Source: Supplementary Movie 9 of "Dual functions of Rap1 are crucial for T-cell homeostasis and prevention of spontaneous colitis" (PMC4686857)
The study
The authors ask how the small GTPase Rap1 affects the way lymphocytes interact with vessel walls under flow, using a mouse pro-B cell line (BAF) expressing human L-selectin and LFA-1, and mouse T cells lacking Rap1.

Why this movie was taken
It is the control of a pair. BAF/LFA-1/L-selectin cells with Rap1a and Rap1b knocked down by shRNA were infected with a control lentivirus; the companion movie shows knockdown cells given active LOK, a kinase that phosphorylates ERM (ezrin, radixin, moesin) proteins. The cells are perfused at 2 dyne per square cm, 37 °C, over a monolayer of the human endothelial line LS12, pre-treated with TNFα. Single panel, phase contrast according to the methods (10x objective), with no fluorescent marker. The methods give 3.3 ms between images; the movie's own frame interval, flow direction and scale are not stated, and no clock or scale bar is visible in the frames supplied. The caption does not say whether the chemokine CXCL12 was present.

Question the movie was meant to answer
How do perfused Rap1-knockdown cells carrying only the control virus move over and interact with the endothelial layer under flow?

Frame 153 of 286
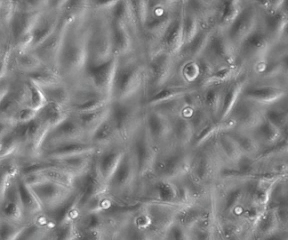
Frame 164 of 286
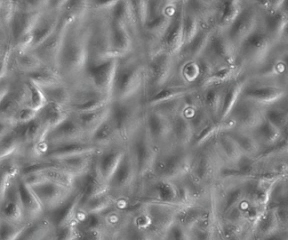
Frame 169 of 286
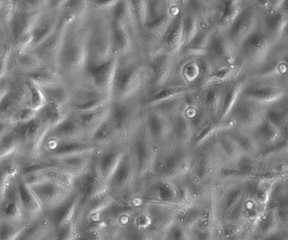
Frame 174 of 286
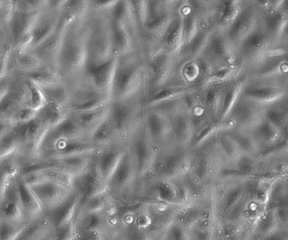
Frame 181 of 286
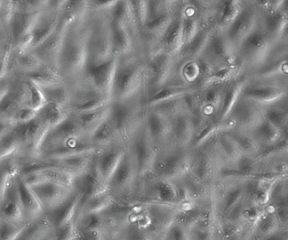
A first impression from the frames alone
The joined doublet may leapfrog on one side rather than tumble end over end. Frames: in nearly every sampled frame the small member lies on the same lateral side of the large one, at about one cell diameter. It is ahead at 153-155, behind at 163-164, ahead at 169-172, beside at 174-191, behind at 196-204, ahead at 212-229, beside at 237-240 and ahead at 245. A full turn in plan view should put it on the opposite side about half the time, and it is never clearly seen there. Inference: the members may take turns. One holds the endothelium while flow swings the other past it, then the roles swap, so left and right swings cancel and no net turning builds up. This differs from the end-over-end tumbling in my notes. A joined pair would then keep a foothold by alternating bonds, which a single round cell cannot do. A tilted dumbbell kayaking about an axis across the flow would also keep the small member on one side, so the bond-driven version is a guess.

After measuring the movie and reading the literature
Joined rolling cells leapfrog, each keeping its side
Two stuck-together bodies rolling along a vessel-lining layer overtook each other eleven times, each always passing on its own side, so this one pair rocked from side to side like a walker instead of spinning or tumbling.

Nothing here tests cause: no inert floor or blocked-adhesion movie contains a rolling pair, and one prediction of the bond-driven idea, a stalling pivot, failed. What follows is motion seen in one pair, with a weaker repeat.

Rap1-knockdown pro-B cells roll on endothelium through L-selectin, and the source paper treats each as a single roller. In this movie one roller is a pair: a full-sized body joined to a smaller, brighter one. The first reader suspected leapfrogging from scattered frames. Frame-by-frame tracking confirms it. The lead changes hands eleven times between frames 146 and 245, all eleven on the same side, with the small member on that side in 100 of 100 frames. About 1050 degrees of back-and-forth turning leaves a net of about 100.

Kayaking would also keep one side, but should shorten the spacing at each pass. Spacing is 9.3 px side by side and 9.2 px in line, while sideways offset doubles. The swings are therefore mostly in the plane of the floor; two fast blurred ones may tilt.

In each swing one member is 1.4 to 2.8 times faster, fitting alternating unequal drag. Against a firm foothold, the slower member speeds up too, the two speeds rise and fall together (r = +0.48), and the pair outruns four single rollers. Passing cells or other bright detections come within 8 px in up to six of eleven swings, so collisions may time some; five swings have none close.

Why sides are kept is open. Swings usually halt before aligning with flow, which would do it. A simple alternating-drag model keeps its side without noise but loses it with small noise, so drag alone is not enough.

In Movie 2, also Rap1-knockdown, one joined cluster swaps the lead three times, the round cell lower in 17 of 19 frames, though offsets are small and one pass is blurred. Four other movies had no clear pair, so nothing follows about Rap1 or LOK.

Figures 1 and 6 and Supplementary Figures 1 and 4 plot frequencies and velocities or show single cells, not pairs. The nearest paper opened, PMC4928115, describes single neutrophils pivoting about off-centre tethers. What is left as new is two joined bodies alternating that role while keeping sides. The smaller body's identity, the bonds, and generality beyond these two clusters are untested; older doublet literature was out of reach.

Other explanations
(1) End-over-end tumbling or one-sense rotation: rejected, ~0.03. Angle never leaves -169 to -23 deg and the sense alternates in all swings.
(2) Kayaking about the cross-flow axis: also keeps one side, but predicts constant lateral offset and shortened spacing at each crossing. Observed the reverse. ~0.1 as the main mode; tilt in the fast swings at 151-152 and 207 is not excluded.
(3) Two independent stop-and-go rollers on a short leash: strictly fixed lanes fit worse (constant-offset rms 2.4 px vs circle 1.3 px). A soft link between two individual rollers is not separable from the preferred account, and the pivot's continued motion favours this wording; ~0.35.
(4) Terrain and collisions time the swings: up to 6 of 11 swings have another bright detection within 8 px (178-188 and 204-209 are certain contacts or passes); 5 of 11 (149-153, 157-164, 165-170, 193-199, 241-245) have none within ~15 px, though 241-245 is beside the ridge. Contributory, ~0.3; not sufficient alone.
(5) Identity or tracking error: bodies differ in size and usually brightness (area ~13-22 vs ~14-38 px), weakest at 180-181 and 207; ~0.05.
(6) The small body is a bleb, dying cell or fragment, not a second lymphocyte: identity unproven; it would change the meaning, not the motion.

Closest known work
PMC4928115 (opened at selected passages), nearest: in single rolling neutrophils on P-selectin, breaking a load-bearing tether gives a forward microjump; when an off-centre tether takes the load, the cell pivots until its centre is downstream of it. Same: pivoting about an off-axis hold. Left as new: two joined bodies alternating that role, each keeping its side over 11 passes.
PMC4686857 (source, opened): same cells; tether-mediated slow rolling of single cells, no pair motion.
PMC4474963 (opened at passages): simulated tethering of a single pseudopod-bearing neutrophil; no two-body pivoting in the passages returned.
PMC10191443 (opened at passages): electrically driven Quincke dumbbells spin and orbit, trimers flip; no flow, no bonds.
PMC5752937, PMC6107293 (abstracts only): receptor-exchange motility of influenza virus; loosely similar.
Ten searches found no leapfrogging cell pairs. Older subscription literature on neutrophil doublets was not reachable.

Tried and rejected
Automatic pair detection mostly returned ring-and-centre double peaks or singles passing one another; only clusters confirmed by eye were kept. One-sense tumbling, regular kayaking and fixed parallel lanes were tested and fit worse. A strictly anchored pivot was rejected: the point of least motion lies outside the pivot. Anti-phase stalls, one of the reader's predictions, are absent in raw speeds (r = +0.48). 'Pairs hold better than singles' is not supported: pair 2.65 vs singles 0.96-2.06 px/frame. My earlier statement that only two swings coincide with other cells was too low: up to 6 of 11 do. A minimal alternating-drag model loses its side readily with small noise, so the side-keeping mechanism is open. Some turn-taking is forced once the angle is confined; one-sidedness and orientation-independent spacing are the informative facts.

